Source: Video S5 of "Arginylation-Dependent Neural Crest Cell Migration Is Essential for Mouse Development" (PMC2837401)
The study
The authors delete the mouse arginyltransferase gene Ate1, whose enzyme adds arginine to proteins, and ask whether this modification plays a part in cell migration, in neural crest cells of embryos and in cultured cells.

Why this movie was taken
It is a scratch-wound assay on a mixed culture. Immortalised fibroblasts from mouse embryos, wild-type and Ate1 knockout, were plated together (knockout to wild-type between 1:2 and 1:6) and grown to a confluent monolayer; part of it was scraped off. Filming began without waiting for the wound edge to recover, in a field with labelled cells at the edge. Single panel, merged: phase contrast of all cells (appears cyan) and fluorescence of GFP, carried only by the knockout cells and shown in red. Wild-type cells are unlabelled. The cell layer is at the bottom, the cleared wound above. The matching figure gives a 12-hour series; Methods give 2 min imaging intervals, but the interval between movie frames is not stated. No clock or scale bar is visible in the frames.

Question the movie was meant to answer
How do knockout and wild-type cells each move relative to the wound when they share one monolayer?

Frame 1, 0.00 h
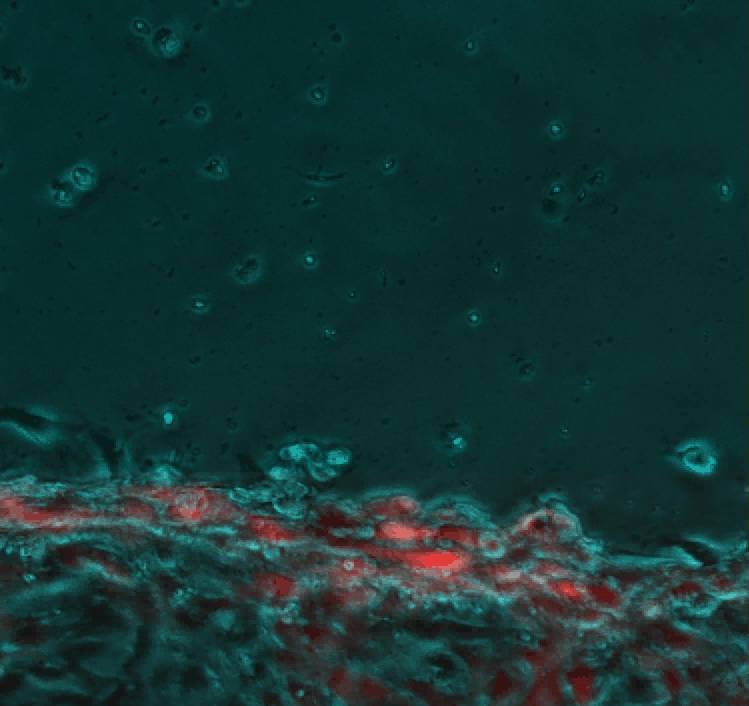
Two kinds of immortalised mouse embryo fibroblast share this monolayer: wild-type cells, and Ate1 knockout cells that cannot arginylate their proteins and carry GFP. Fibroblasts facing free space normally polarise toward it, push out a lamellipodium by Arp2/3-driven actin assembly, anchor it with new adhesions and pull the rear forward by myosin contraction. Beta-actin is among the known arginylation targets, so losing Ate1 could weaken the protruding edge. Because both genotypes meet the same wound, medium and neighbours, a difference between them would point to the cells' own machinery, although crowding and contact with neighbours could still shape it.

The layer has just been torn and has hardly begun to respond. Its margin is a thick, phase-bright ridge of bunched cells lying along the cut, probably peeled back and retracted by their own contractility, with a clump of rounded, likely damaged cells still attached. GFP-positive knockout cells are concentrated in this ridge, with more scattered behind, so they start at or near the front. Most of the margin shows no broad lamella; only a few unlabelled cells, at either end, reach past it. The cleared surface holds just scattered rounded cells and remnants, leaving room to migrate.

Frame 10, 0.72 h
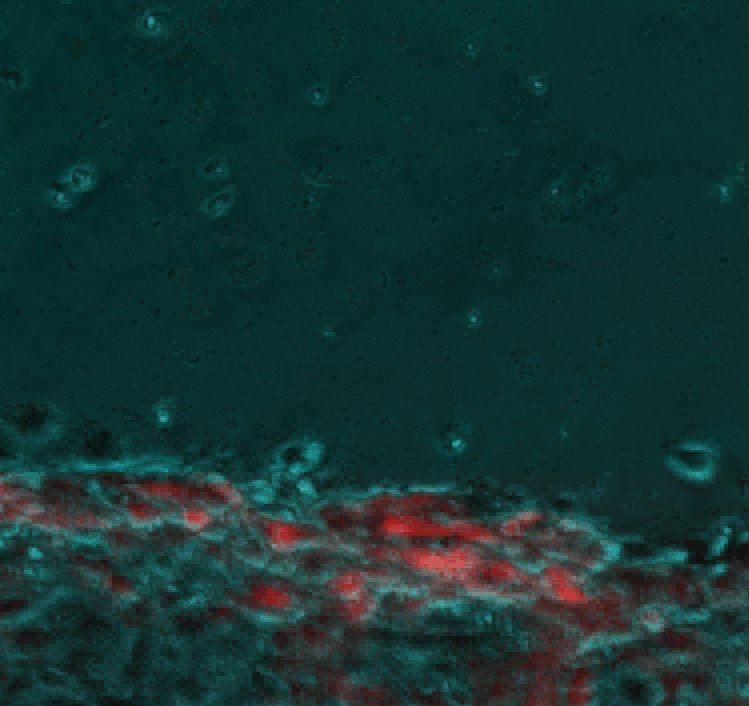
The torn margin is settling back onto the dish rather than migrating. Over this interval the bulges along the ridge subside, and the bunched knockout cells separate into distinct GFP-positive bodies, many stretched along the cut rather than pointing into the wound. The cells are probably respreading and remaking adhesions after the recoil, though a small focus change could also sharpen the GFP signal.

At one end, the uneven border draws out into a smooth, phase-bright line just ahead of the knockout cells, suggesting a margin under tension along its length. Its front shifts forward only slightly, and a few unlabelled cells still lie beyond it. The attached clump of rounded cells loosens and shrinks, probably as damaged cells detach.

Neither genotype has made a clear advance. Knockout cells remain at or just behind the front, so this early delay looks like shared recovery from injury and does not yet reveal an Ate1-dependent difference.

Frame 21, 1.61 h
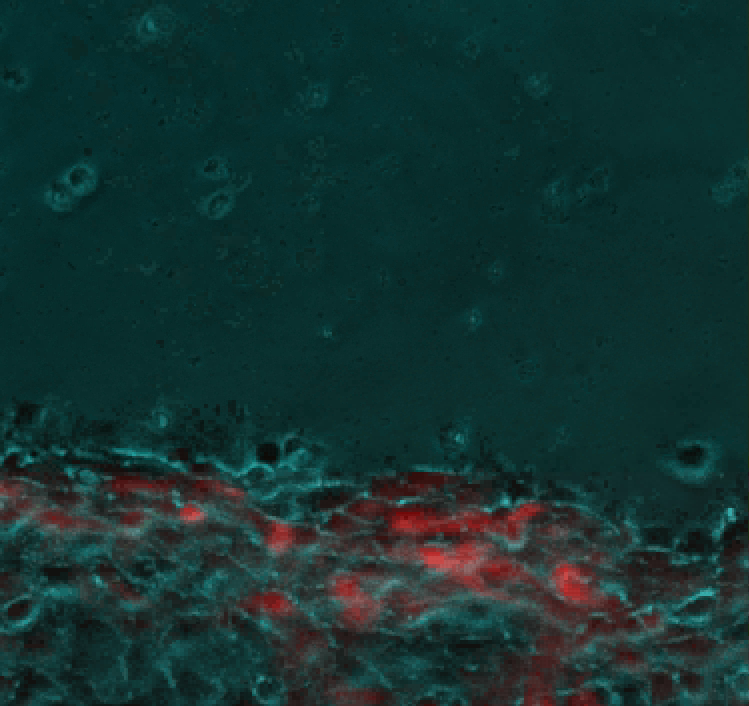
The wound margin is beginning a slow forward spread, and still behaves as a sheet rather than as individual migrating cells. Next to the shrinking clump of rounded cells, the smooth phase-bright border lengthens until it reaches the clump, and it creeps slightly into the wound. Most of the clump has flattened or gone, leaving a few rounded bodies. The front cells are probably rebuilding adhesions and starting low protrusions, perhaps held back by tension along the edge.

Along the middle of the margin, a dim GFP-positive knockout cell moves forward with the border, so Ate1 loss does not prevent this first shift. Most brighter knockout cells a few rows back hardly change position and remain stretched along the cut. The unlabelled rim ahead of some of them could be wild-type cells, or knockout lamellae too thin to show GFP, so no genotype difference can yet be called. Cell outlines sharpen abruptly throughout the layer, indicating refocusing rather than sudden spreading.

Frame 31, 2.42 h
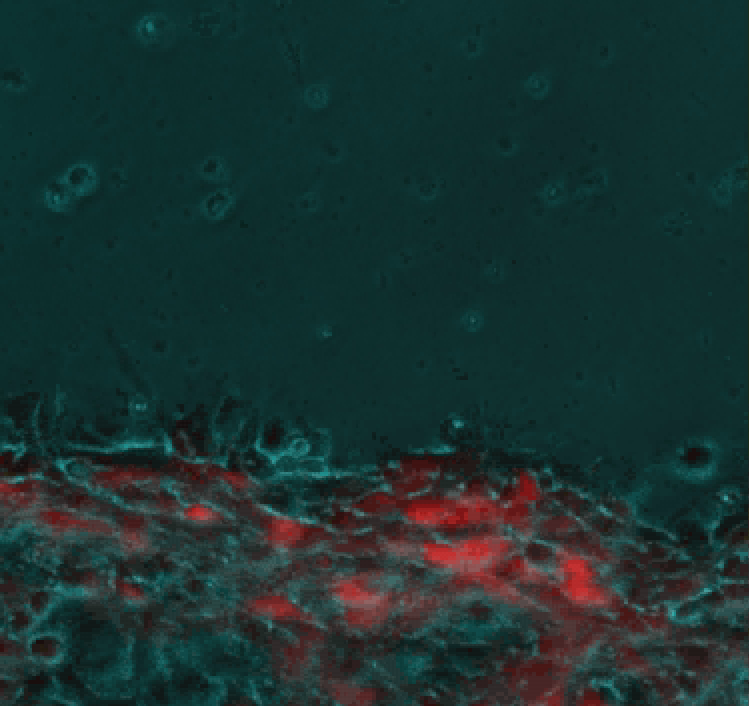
The front is moving from tension-held spreading into active protrusion, though unevenly. Beside the remaining rounded cells, separate narrow processes now reach into the wound beyond the smooth border, and at the far end a long thin unlabelled process lies far ahead of the margin, near where unlabelled cells already sat past the border at the start. They appear together with an image refresh at about 1.9 h, so some probably formed earlier. Their shapes suggest individual cells are overcoming edge tension by polymerising actin and gripping bare dish.

Both genotypes take part. Most of these processes lack GFP and are probably wild-type, but by 2.4 h one body pushing out within the cluster carries faint GFP, so a knockout cell belongs to this first cohort. The dim GFP-positive cell at the middle advances slightly with the border, while a brighter one just behind it turns from oblique to nearly upright, its tapered end toward the wound. Loss of Ate1 therefore abolishes neither early protrusion nor orientation. Most other bright knockout cells still lie along the cut, perhaps boxed in. Unlabelled cells lead at the far end, but they also started further out.

Deep in the layer a rounded cell becomes two bodies by about 1.9 h, most likely dividing, and a neighbour then rounds up; their genotype is unclear.

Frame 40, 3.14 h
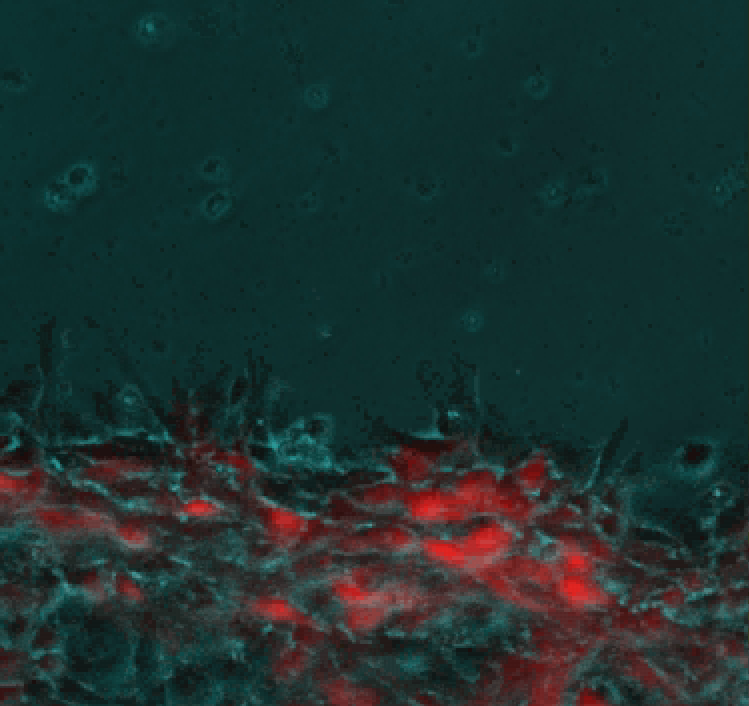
Protrusion is now spreading along most of the margin, as more cells break from the tensed border and probe bare dish. Narrow unlabelled processes lengthen beside the remaining rounded cells, and from about 2.9 h new ones stand out at the far end, ahead of the middle knockout cells and on the other flank. Actin polymerisation probably drives these tips while the bodies wait for adhesions firm enough to pull against.

Knockout cells near the edge protrude or advance modestly. The GFP-positive cell in the protruding cluster becomes plainer and reaches further out among its unlabelled neighbours. At the middle, the concave border stretched between anchor points belongs to a dark cell without GFP that spreads ahead of the dim knockout cell, while the upright knockout cell behind edges forward; the brightest bodies barely move. The lead is thus mostly, not entirely, unlabelled, and thin knockout processes could still be missed.

Within the layer, the cell that had rounded up cleaves into two touching bodies between about 2.8 and 2.9 h, most likely completing mitosis, so proliferation continues behind the front. A second rounded cell, among the bright knockout cells, loses its smooth outline at the same time and turns irregular, either dividing or dying.

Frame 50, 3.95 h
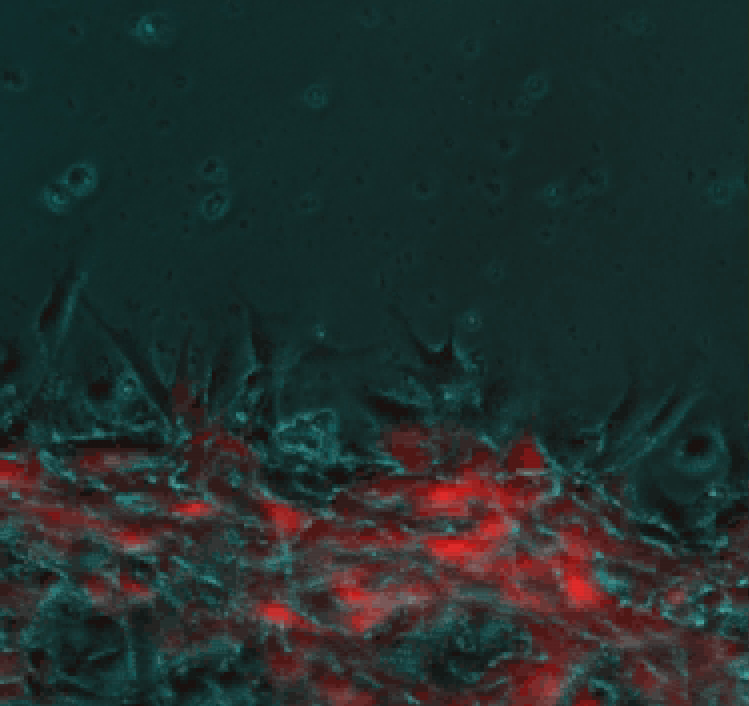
Unlabelled cells are turning protrusion into migration. Beside the far-end margin, a spindle-shaped unlabelled cell now has its body, not just its tip, out on bare dish, so its adhesions probably grip well enough for myosin to pull the rear along. Ahead of the middle knockout cells, an unlabelled cell spreads steadily into several points joined by concave edges, typical of a fibroblast pulling between adhesions. On the other flank, parallel processes lengthen. Finer detail near 3.9 h partly reflects an image refresh.

Knockout cells respond more weakly. The upright one becomes a triangle with its apex toward the wound by about 3.9 h, though that outline sharpens with the same refresh, and a dim GFP-positive cell keeps its place within the protruding cluster, so polarisation survives Ate1 loss. The brightest bodies hardly move.

The gap between genotypes is widening. At the middle, where knockout cells began at the front, an unlabelled cell now lies ahead of them, which argues against starting position there. At the far end it remains an explanation, because unlabelled cells already lay past the margin at the start. Crowding is also possible.

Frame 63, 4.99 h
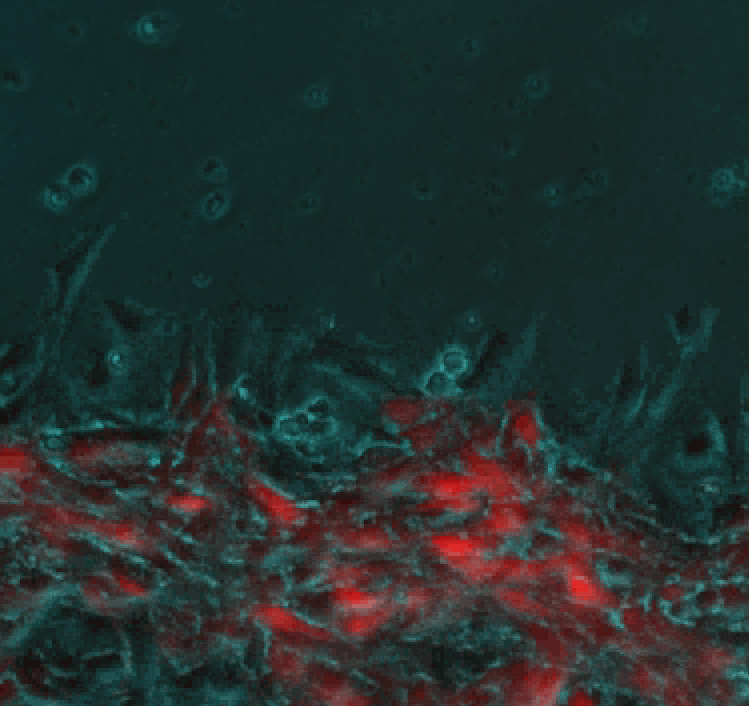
An unlabelled cell at the front pauses its migration to divide, while its neighbours keep pulling into the wound. The multi-pointed cell ahead of the middle knockout cells draws in, is round and phase-bright by about 4.3 h, and becomes two touching round daughters by about 4.8 h, a timing typical of mitosis. Rounding disassembles most adhesions and builds a stiff actomyosin cortex, so this cell temporarily gives up its advance. It shows no GFP even when rounded and thick, which makes a wild-type identity more secure than thin processes could.

Beside it a broad unlabelled cell pushes forward, the far-end spindle advances, and on the other flank a process lengthens markedly, then widens at its tip.

Knockout cells near the edge also gain some ground: the upright one elongates and moves forward, and GFP-positive cells at the protruding cluster grow narrow points toward the wound. Brighter cells behind barely move, so the deficit still looks like slower advance, not lost polarity, although crowding could contribute.

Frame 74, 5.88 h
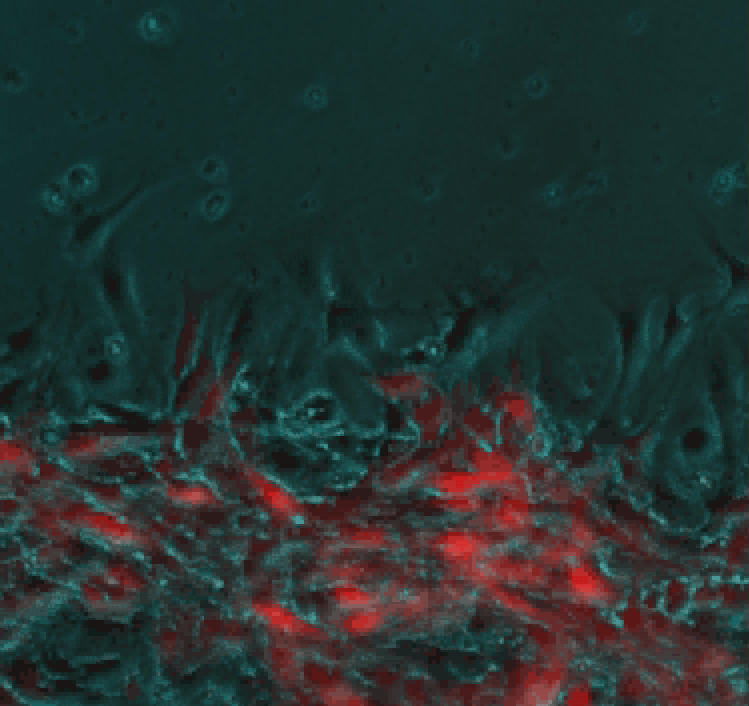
The dividing front cell finishes mitosis and its daughters rejoin the migration, a sign that division cost this unlabelled lineage only a short pause. Both elongate by 5.15 h and lose their bright, rounded outlines by about 5.3 h, presumably as the mitotic cortex relaxes and adhesions reform. One becomes a spindle pointing into the wound, while the other flattens along the margin. A bright speck beside them is not good evidence of a midbody, because a similar speck already lay under the parent cell before it rounded.

Other unlabelled cells keep the lead: the far-end spindle carries its body further onto bare dish, and on the opposite flank another front cell advances with elongated cells lined up behind it.

Knockout cells now diverge among themselves. In the protruding cluster, a slender GFP-positive cell has moved its body clearly forward, though an image refresh at about 5.8 h makes the shift look sudden, and the dim cell at the middle front advances almost as far. Ate1 loss therefore permits real translocation, not just orientation. The upright cell gains somewhat less, and the brightest cells behind hardly move, so knockout advance remains weaker overall, with local crowding probably adding to the variation.

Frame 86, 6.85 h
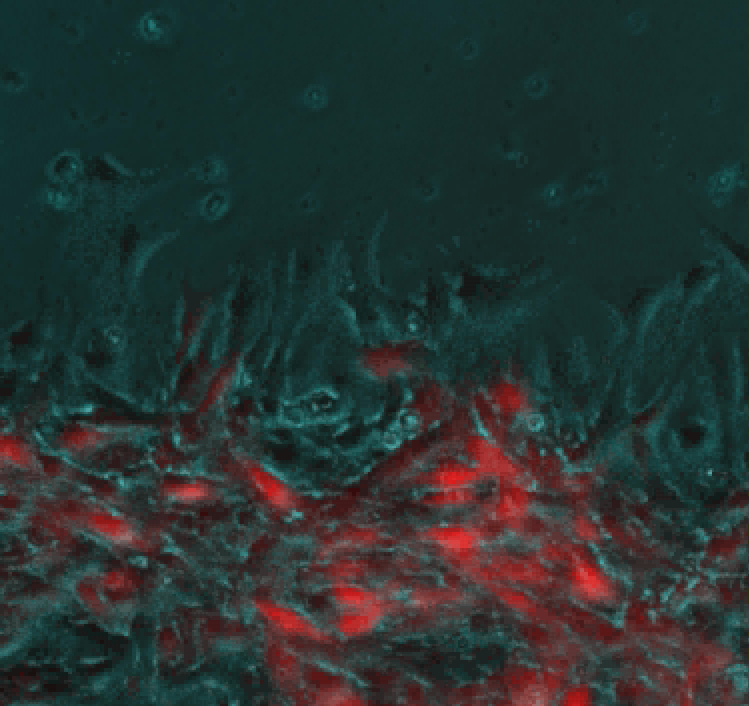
The unlabelled front cells are now migrating in earnest, widening the gap. The far-end spindle carries its body well forward and, on reaching the loose rounded remnants, broadens into a front with a concave edge, probably as its lamellipodium spreads over newly gripped dish. A cell behind it follows. Beside the middle knockout cells, the spindle-shaped unlabelled cell, probably one of the recent daughters, also advances and spreads.

Knockout cells gain less. One moderately bright GFP-positive cell behind the middle front moves its body forward and stands apart from its neighbours, though still elongated along the margin. The slender pair and the upright cell edge ahead slightly, while the brightest cells stay put. Loss of Ate1 thus again looks like slow translocation, with crowding still a possible contributor.

Just behind the front, another cell rounds up by 6.36 h and becomes two small round bodies by 6.85 h, most likely dividing; faint GFP overlap leaves its genotype uncertain.

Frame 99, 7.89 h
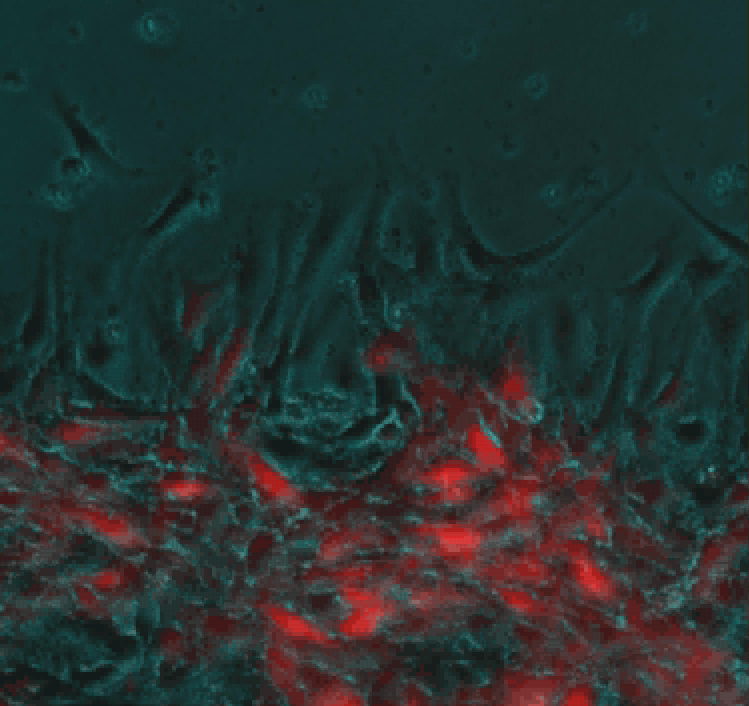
The unlabelled cells now form a broad migrating front, with the knockout cells trailing behind. The far-end leader moves steadily past the loose rounded remnants, with a pointed tip and concave sides, while a second spindle-shaped cell follows. Ahead of the middle knockout cells, an unlabelled cell stretches a concave edge between two long points, as expected when actomyosin tension pulls on separated adhesions. This middle advance appears abruptly at about 7.7 h because an image refresh reveals thin processes, so earlier notes probably underestimated how far they reached.

The two round bodies behind the front become angular and flatten by about 7.4 h, supporting division followed by respreading.

Knockout cells still respond: the slender pair creeps forward, the upright cell sharpens its apex toward the wound, and the one behind the middle front draws in from its elongated shape. The brightest bodies behind hardly move. Unlabelled cells now occupy the open ground ahead of the most forward GFP-positive bodies, so crowding may increasingly compound any motility defect caused by Ate1 loss.

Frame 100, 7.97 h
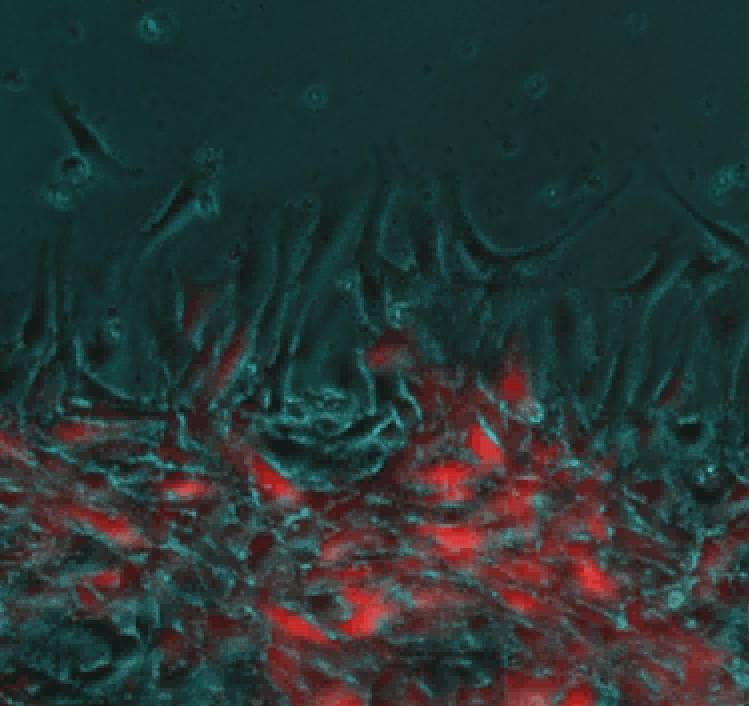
Neither genotype moves measurably over these five minutes, as expected for fibroblasts, which typically crawl at tens of micrometres per hour or less. The far-end leader and its follower, the concave-edged cell ahead of the middle knockout cells, and the slender, upright and brighter GFP-positive cells all hold their positions and shapes. Outlines sharpen across the whole layer at once, which is an image refresh or slight refocus rather than new ruffling or contraction.

The clearer outlines do support the arrangement described before: elongated, mostly unlabelled cells lie roughly parallel and point into the wound, while many bright knockout cells behind remain oblique to it or lie along the old cut. That difference in alignment fits weaker forward translocation without Ate1, but cells further back are also more crowded, so position could still account for part of it.

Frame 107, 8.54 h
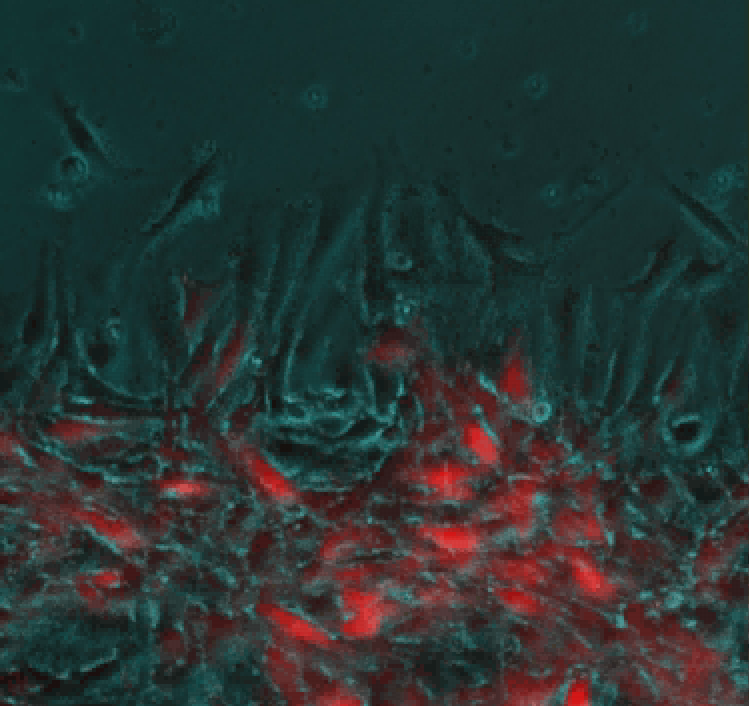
The leading unlabelled fibroblasts are reshaping, bringing cell mass into processes they had already extended. The far-end leader loses most of its concave flank and narrows to a spindle with little forward gain, while its follower pushes its tip past the rounded remnants. Ahead of the middle knockout cells, the smooth concave edge fades from about 8.2 h as a dark body fills its bend and one long arm thins. On the other flank, a curved process straightens into a thicker spindle. Probably myosin contraction draws cytoplasm toward the firmer adhesions as weaker ones release, though image refreshes exaggerate the suddenness.

The upright knockout cell lengthens its apex and shifts slightly toward the wound, and the slender pair changes little. The brightest knockout cells behind remain almost fixed. Polarity without matching translocation thus persists in the knockout cells near the front, but unlabelled cells ahead of them still leave crowding as a possible contributor.

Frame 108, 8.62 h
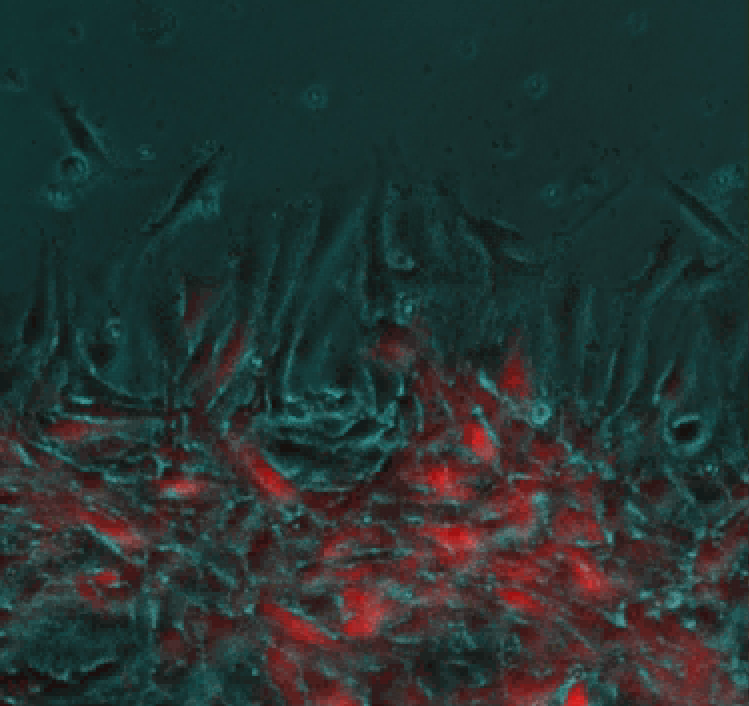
Neither genotype migrates measurably over these five minutes, which fits the slow adhesion turnover and rear retraction that limit fibroblast crawling. The far-end spindle and its follower, the unlabelled cells ahead of the middle knockout cells, and the upright and slender GFP-positive cells all keep their places and shapes. GFP looks slightly weaker and patchier in many knockout cells at once, so this is an image refresh rather than lost expression or cell thinning.

The still layer does show one limit on the genotype comparison. Between the knockout groups at the old margin, a GFP-free patch remains bunched in phase-bright folds running along the cut, while other unlabelled cells have spread far ahead. It lies where the clump of rounded, probably damaged cells stayed attached after the scrape, so local injury is a likely reason for the stall. The cells are probably wild-type, although weak GFP could be missed. If so, having Ate1 does not guarantee advance, and damage, packing or leftover tension also holds cells back. The overall unlabelled lead persists, but it reflects a tendency among cells rather than a strict sorting by genotype.

